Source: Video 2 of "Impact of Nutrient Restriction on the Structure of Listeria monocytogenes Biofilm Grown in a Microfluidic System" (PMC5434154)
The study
The authors grow two Listeria monocytogenes strains isolated from pork plants, Lm76 and Lm132, in full-strength BHI (rich) or BHI diluted 10-fold in water (BHI/10, poor), in static plates and in a BioFlux microfluidic system, and compare the biofilms.

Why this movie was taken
It follows biofilm growth of strain Lm76 (strain named in the text, not the caption) under flow in both media. Phase-contrast time lapse, unstained, so grey levels are not a marker. Top section: BHI; bottom section: BHI/10 (faint labels). Two bright horizontal lines divide the view into three bands; the middle band is not described, and is probably the space between two channels. Before flow, cells were left 4 h to attach; then 30°C, 0.05 Pa shear, 50 µl/h. Filmed across 24 h, played at 16 frames per second. Methods give a 10X objective and one picture per 10 min, but the file has more distinct frames than that implies, so the interval is uncertain. No clock or scale bar visible.

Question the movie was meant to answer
How does the biofilm develop over time under flow in each medium, and does its appearance differ between them?

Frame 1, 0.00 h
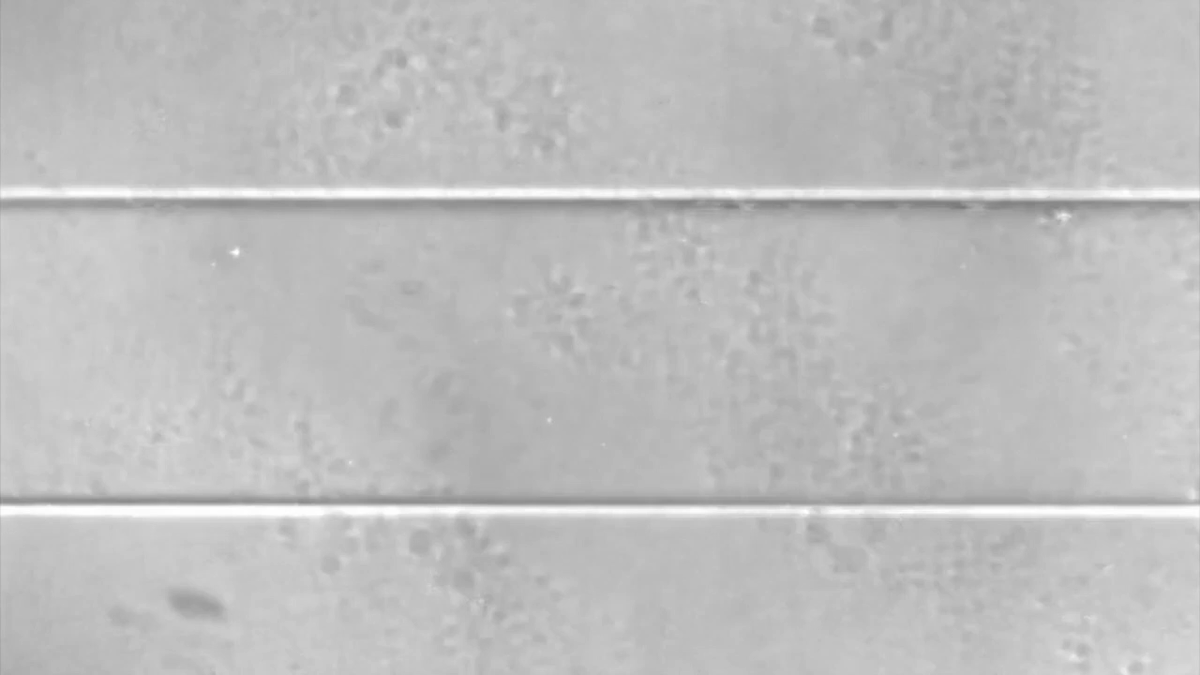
Listeria monocytogenes is a Gram-positive rod, roughly 1–2 µm long, that persists in food plants by fixing itself to surfaces. Attached cells hold on through surface proteins and wall polymers, divide in place, and retain daughters in a matrix that in this species is known to include protein, extracellular DNA and polysaccharide. At 30°C, flagella can help the cells reach a surface. Here strain Lm76 has had 4 h to settle and now faces a gentle, steady flow that renews nutrients but removes weakly held cells and secreted products, so what accumulates reflects growth plus adhesion minus detachment. The upper channel offers rich BHI, the lower BHI/10. The comparison asks whether scarcity merely slows growth or also changes how the cells organise, for instance by favouring filaments or chains over compact clusters.

At the start, neither channel holds a recognisable biofilm: both are largely clear, with no continuous layer, clump or strand. Any founder cells are probably sparse and barely resolved at 10X. The mottled patches are poor evidence of colonisation, because they also cross the middle band, which probably carries no culture; they more likely belong to the device or optics. The two media therefore start looking alike.

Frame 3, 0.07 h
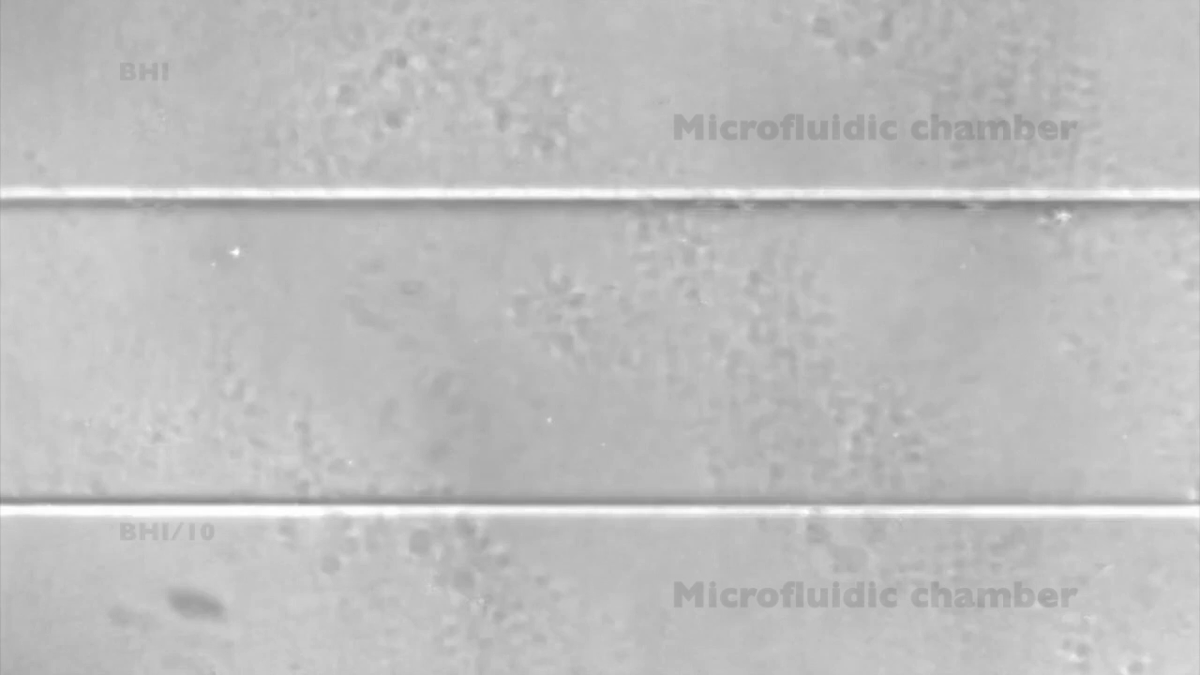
Neither population of Listeria has visibly changed: no cluster, chain or layer has appeared in rich or diluted BHI, and the mottling sits exactly where it was, in the channels and in the band between them. That fits the biology. About four minutes have passed by the nominal clock, whereas L. monocytogenes in rich broth at 30°C is known to need roughly an hour to double, so any attached founders would have completed only a small fraction of one cell cycle. They may be adjusting to fresh medium and flow, but that would not show at this magnification.

The stillness also shows no wave of detachment, although sparse single cells could be lost unseen. The captions that have now appeared identify the upper channel as BHI and the lower as BHI/10. They leave the middle band unnamed, which modestly supports reading it as the space between channels and its texture as background rather than biofilm.

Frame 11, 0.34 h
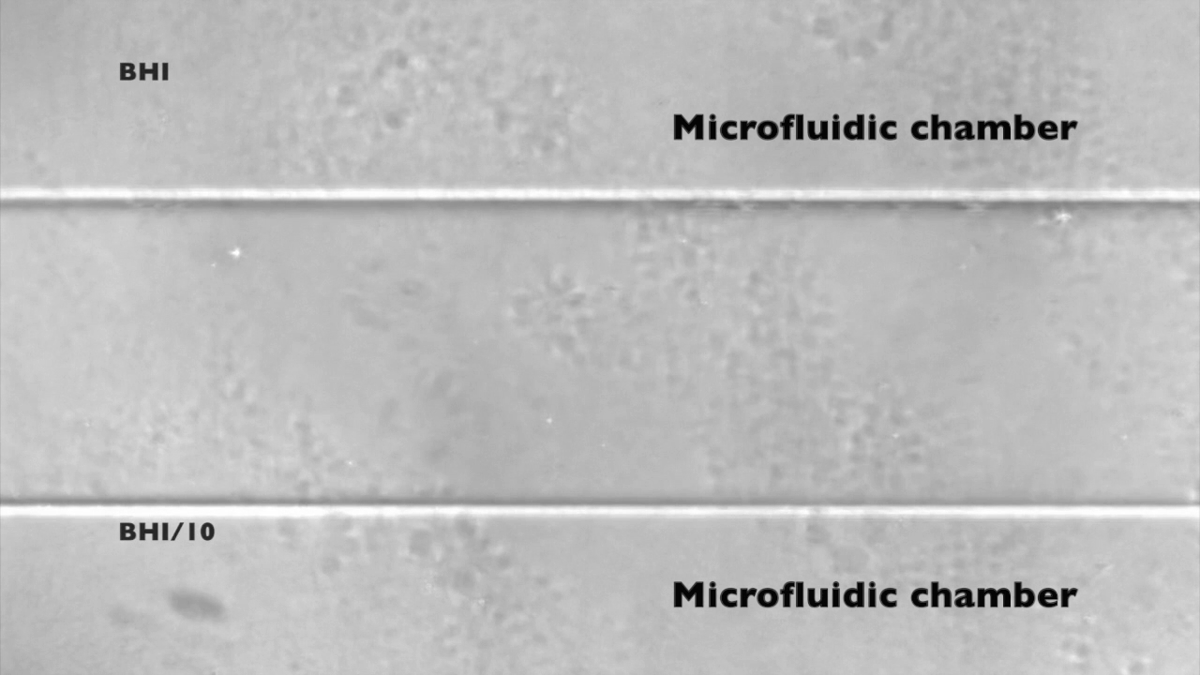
Listeria has still built nothing visible in either medium: neither the BHI nor the BHI/10 channel has gained a cluster, chain or film. About 20 minutes into the record by the nominal clock, even well-fed cells would probably not have completed one division. A founder that is lengthening or strengthening its hold would add too little material to show at this magnification. Any growth penalty from dilute broth is therefore still hidden, and the matching appearance of the two channels says nothing yet about how the strain responds to scarcity.

The whole view has become slightly crisper and grainier, but the cell-free middle band gains about as much as the two channels, so this reflects focus or video compression rather than new cells. Both outer bands, and not the middle one, are now captioned as microfluidic chambers, which strengthens the earlier reading that the middle carries no culture and serves as a rough reference.

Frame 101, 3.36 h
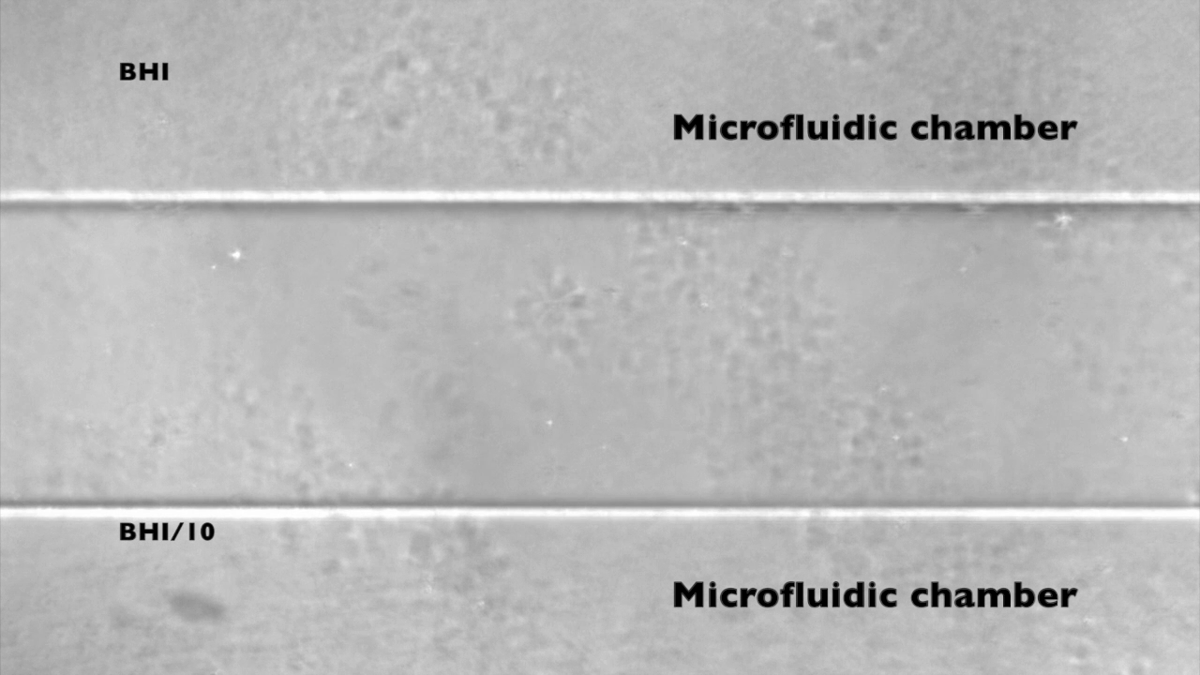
Listeria is probably now making its first visible mark. A faint, fine-grained, slightly streaky texture has built up gradually in both chambers, clearest in BHI/10, where it begins to veil the older coarse mottling. The middle band has stayed essentially smooth between its fixed blotches, so a focus or illumination change across the whole field explains this poorly. Material accumulating inside the chambers fits better, most likely attached cells and their daughters spread thinly over the surface.

Three hours would allow a few divisions at the rates known for rich broth at 30°C, enough to turn unresolved founders into a faint lawn. The streaks in BHI/10 might be short chains or elongated cells lined up by flow, but single rods are not resolved here, so that is a guess. No compact cluster has formed in either medium. The stronger texture in BHI/10 does not show faster growth, because founder density and cell arrangement also affect contrast.

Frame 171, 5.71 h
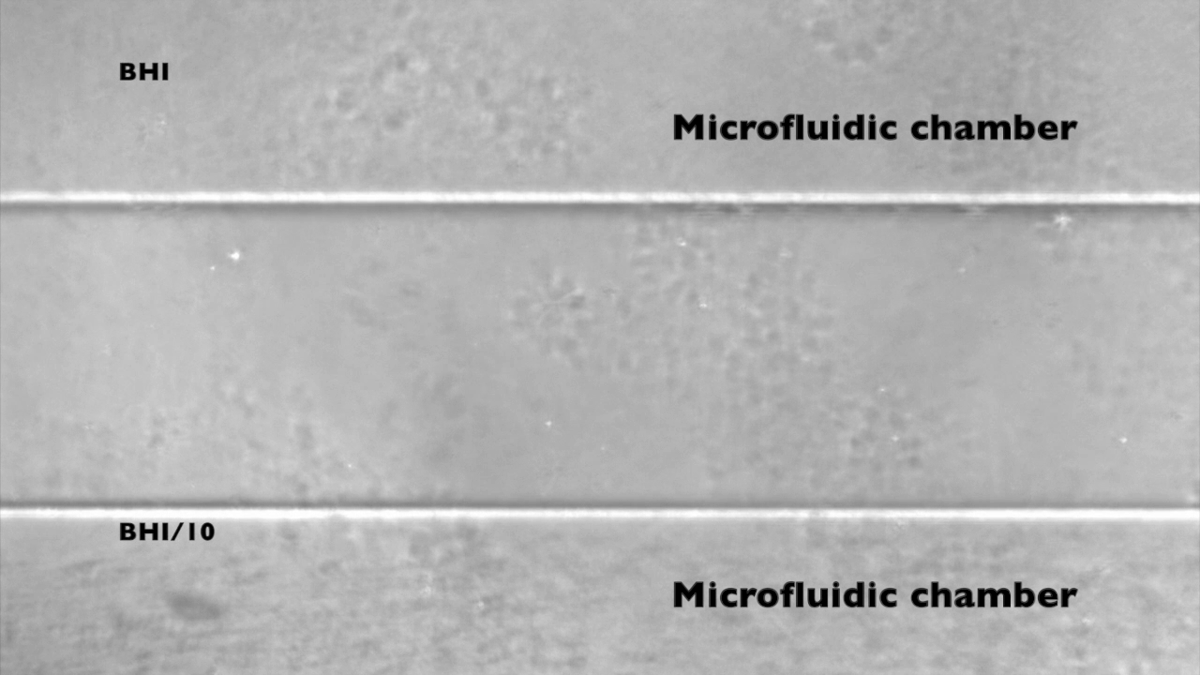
The two Lm76 populations now part ways. In dilute broth, cells are probably organising into strands: the faint streaks in BHI/10 steadily darken into short wisps running roughly along the channel, and partly veil the older mottling and the dark oval body. They intensify gradually and roughly in place, as expected if attached cells divide and keep their daughters, rather than if clumps arrive from upstream. Flow may be drawing chains, elongated cells or matrix along its axis; single cells remain unresolved, so these cannot be told apart.

In BHI, the fine grain stops gaining at about 3 to 4 h and then fades: by 5.7 h one clear patch of that chamber has lost all it had gained and another about half. The middle band does not share this rise and fall, so focus alone is a poor explanation. The early BHI colonists may be leaving the surface as fast as they multiply; a companion BHI recording from this study marks filaments coming off the chamber under flow. Alternatively, cells may be closing into an even lawn with little phase contrast. Either way, rich food speeding division has not produced lasting visible structure, which points to retention or arrangement rather than growth rate.

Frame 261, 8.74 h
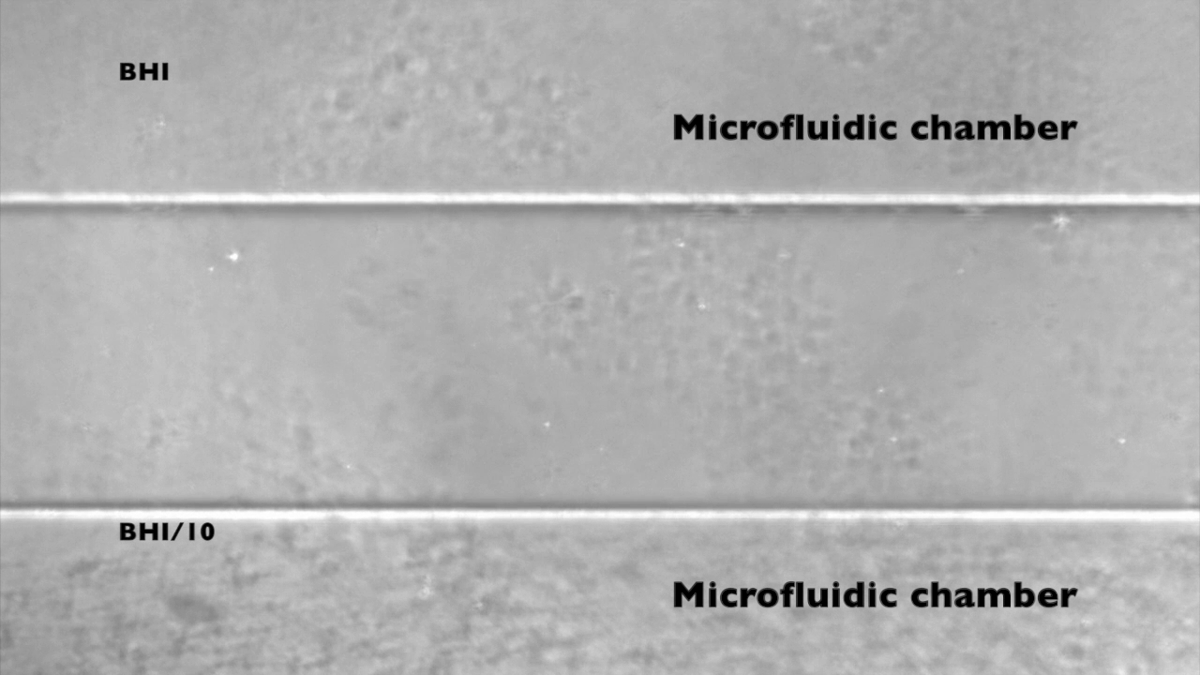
Lm76 in dilute broth is probably thickening its streaks into a patchier, more connected layer. In the BHI/10 chamber, the fine wisps along the channel have gradually given way to coarser dark flecks, the layer's contrast has grown by roughly two fifths, and the dark oval body is further veiled. A few flecks run obliquely, but most remain aligned with the channel: about 40% of the edge contrast lies within 20° of its axis, close to the value three hours ago and well above the roughly 22% expected of random directions. Flow, or chains laid down along it, therefore still appears to set the pattern. Retained daughters, in chains or held by matrix, could be filling gaps between neighbouring strands, although no bridge between individual cells is resolved. The steady build-up, without sudden arrival or loss, favours growth in place, though capture of drifting cells could contribute.

The BHI population shows no cluster or network, and its early fine grain has gone on fading, until the clearer parts of that chamber look little different from the middle band. The contrast between media is now stronger as a difference in visible organisation or retention, not a measure of cell number.

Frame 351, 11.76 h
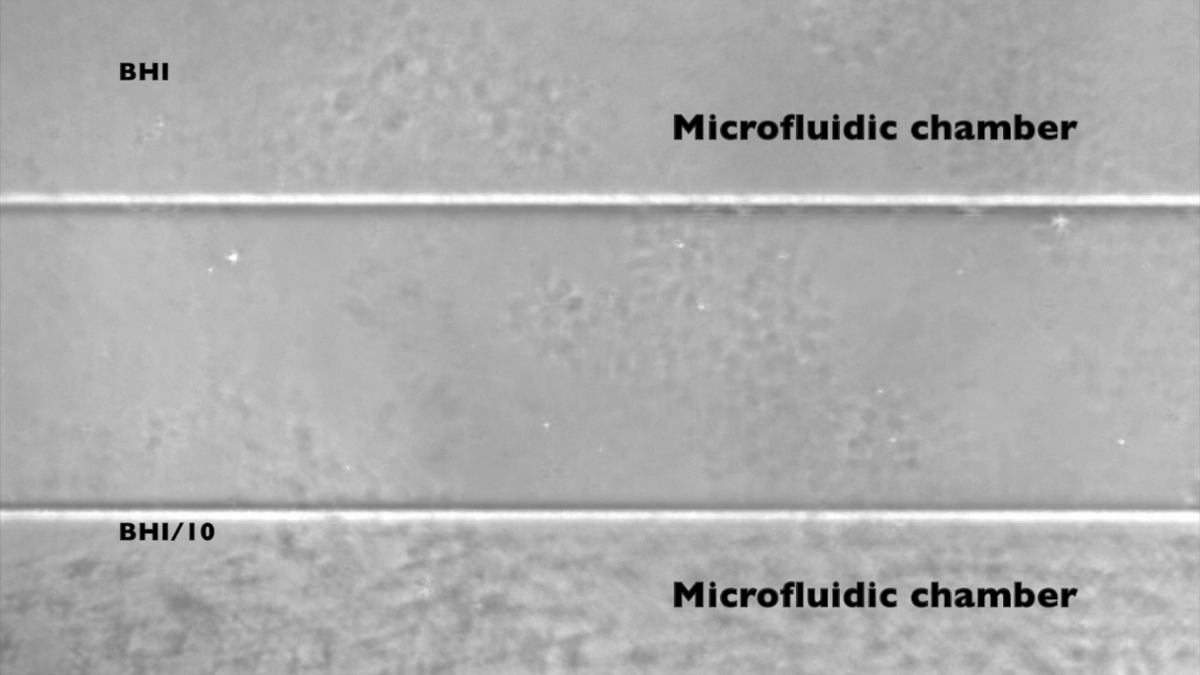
In dilute broth, Lm76 is probably consolidating its patchy layer while still adding to it. Over these three hours in BHI/10, the finer flecks merge into broader, cloudier wisps, about 15% wider along the channel, and the layer's overall contrast rises by roughly a fifth while its finest grain no longer increases. The wisps still lie mainly along the channel, and the outline of the dark oval body is further blurred. The middle band keeps its detail, so defocus of the whole field is unlikely. Daughters may be filling gaps and starting to stack, with cells and matrix above the original layer scattering light and hiding the sharper strands beneath, but thickness cannot be measured here. Local rearrangement by flow could look similar.

The change is slow, with no abrupt loss of a patch, so retention still appears to exceed detachment. Other work describes L. monocytogenes under continuous flow forming networks of knitted chains of elongated cells (PMC3230620); these wisps are compatible with that, but chains remain unresolved.

In BHI, the population still shows no distinct strand or cluster. The faint texture in its clearer parts is more changeable than in similar parts of the middle band, which hints at cells settling and leaving, but the signal is weak.

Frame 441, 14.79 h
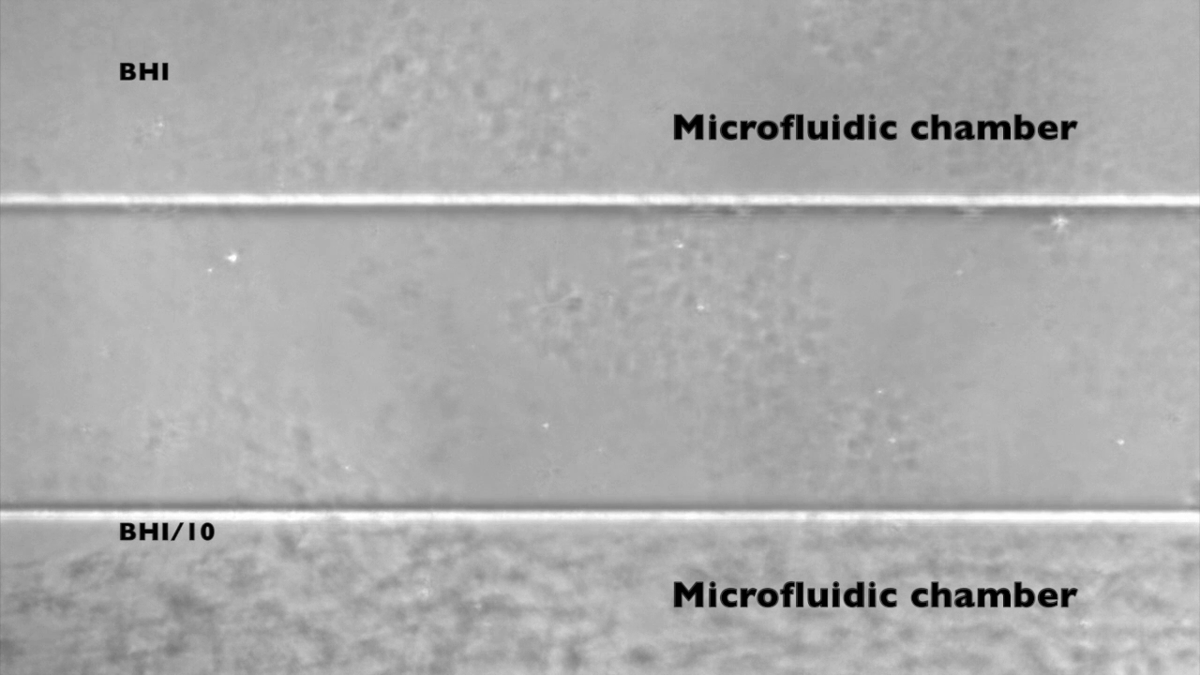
Lm76 in dilute broth is still building its layer, but more slowly, and is remodelling it as it does so. In BHI/10, the main dark patches stay anchored for three hours while contrast rises by about a tenth, half the gain of the previous three hours, and the wisps continue to broaden along the channel. The finer wisps between them shift, and one of the densest patches becomes more diffuse. This persistence under continuous flow means that the attached material is firmly held, probably by cell-to-cell contacts and matrix, while division, small losses and local rearrangement alter its detail. No sheet peels away and no clump visibly arrives. The walls and the middle band stay nearly constant, so focus drift does not explain these changes.

The slowing could mean that detachment is catching up with growth, or that cells inside the layer are dividing less. Growth could also continue unseen, because phase contrast stops tracking biomass well once cells overlap.

The BHI population still forms no distinct strand or cluster. Its coarse mottling is almost as stable as that in the middle band, but the faint texture between the mottles keeps changing more, so some cells may still be coming and going there.

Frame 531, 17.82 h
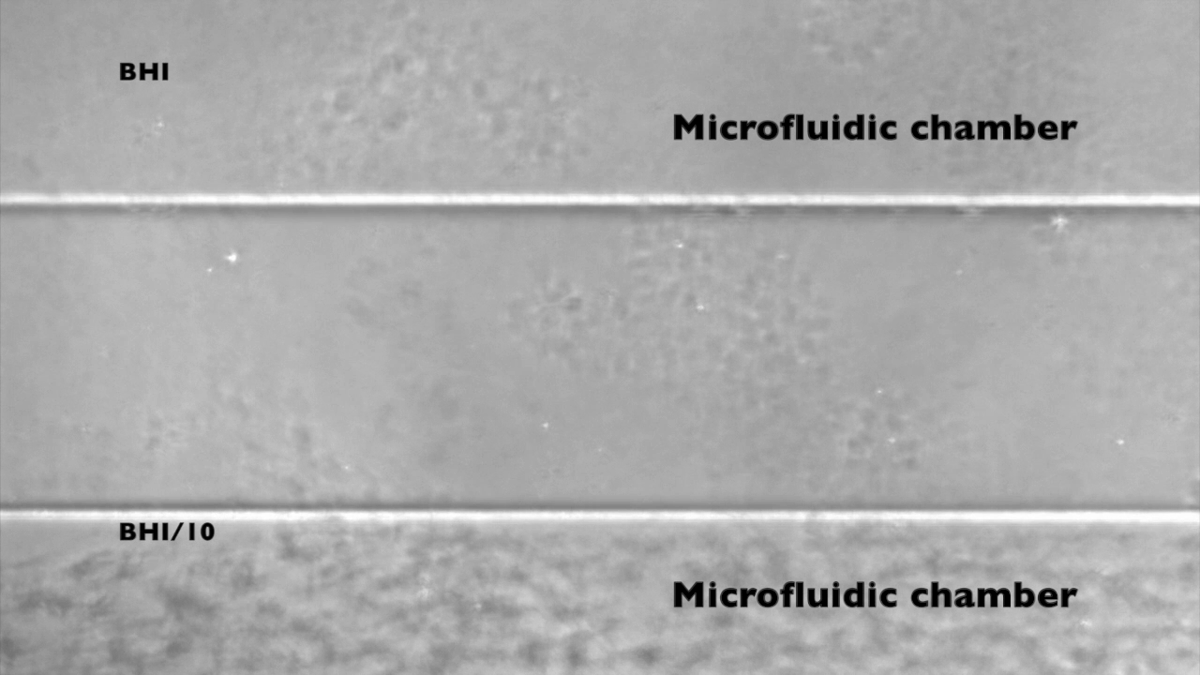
Lm76 in dilute broth is still adding to its layer, now slowly and locally. In BHI/10, contrast rises only about 6% in three hours, yet the wisps keep broadening along the channel. The clearest gain is beside the dark oval body, where a dark streak strengthens and a new dense patch begins to gather after about 16 h. Elsewhere the main patches stay anchored while their edges blur and the wisps between them shift in small steps. Nothing large visibly tears away, and the middle band does not share these changes.

Such a slowdown suggests that division, cell loss and local rearrangement are approaching balance over most of the surface, while a few sites still gather cells and matrix. Flow keeps renewing the dilute broth, but cells buried under neighbours may receive little of it. Some may have stopped dividing or died, yet they would still add to the scattering, because phase contrast does not separate live from dead cells. The patches therefore show retention, not viability.

The BHI population still shows no strand or cluster. Richer medium has not produced a comparable texture, but an even layer could escape detection, so lower biomass there remains unproven.

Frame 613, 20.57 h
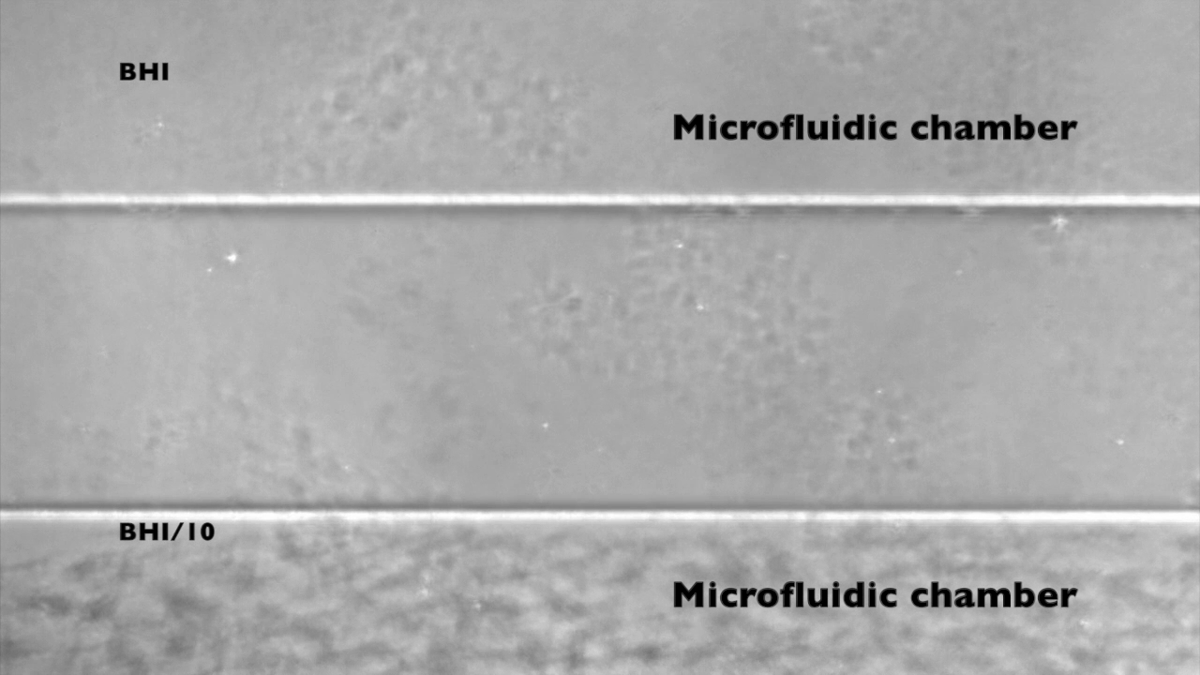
Lm76 in dilute broth is holding its layer near a steady state, with one site still thickening. Overall contrast in BHI/10 rises by only about 5% in one part of the chamber and hardly at all in another. The broad patches keep their places while the wisps within and between them change shape in small steps. Beside the dark oval body, the dense patch that began to gather a few hours ago more than doubles its dark area, probably by local growth or by capturing and retaining cells and matrix.

Little net gain with continuing local turnover suggests a deformable network of cells and matrix that the flow can bend, and from which it may pluck small pieces, without breaking its anchorage. Residual division could replace those losses, but a nearly dormant layer that only shifts under flow would look much the same outside the thickening site.

The BHI population shows no new strand or cluster, and its coarse mottling is nearly as steady as that in the middle band. Late growth has therefore not narrowed the visible difference between media.

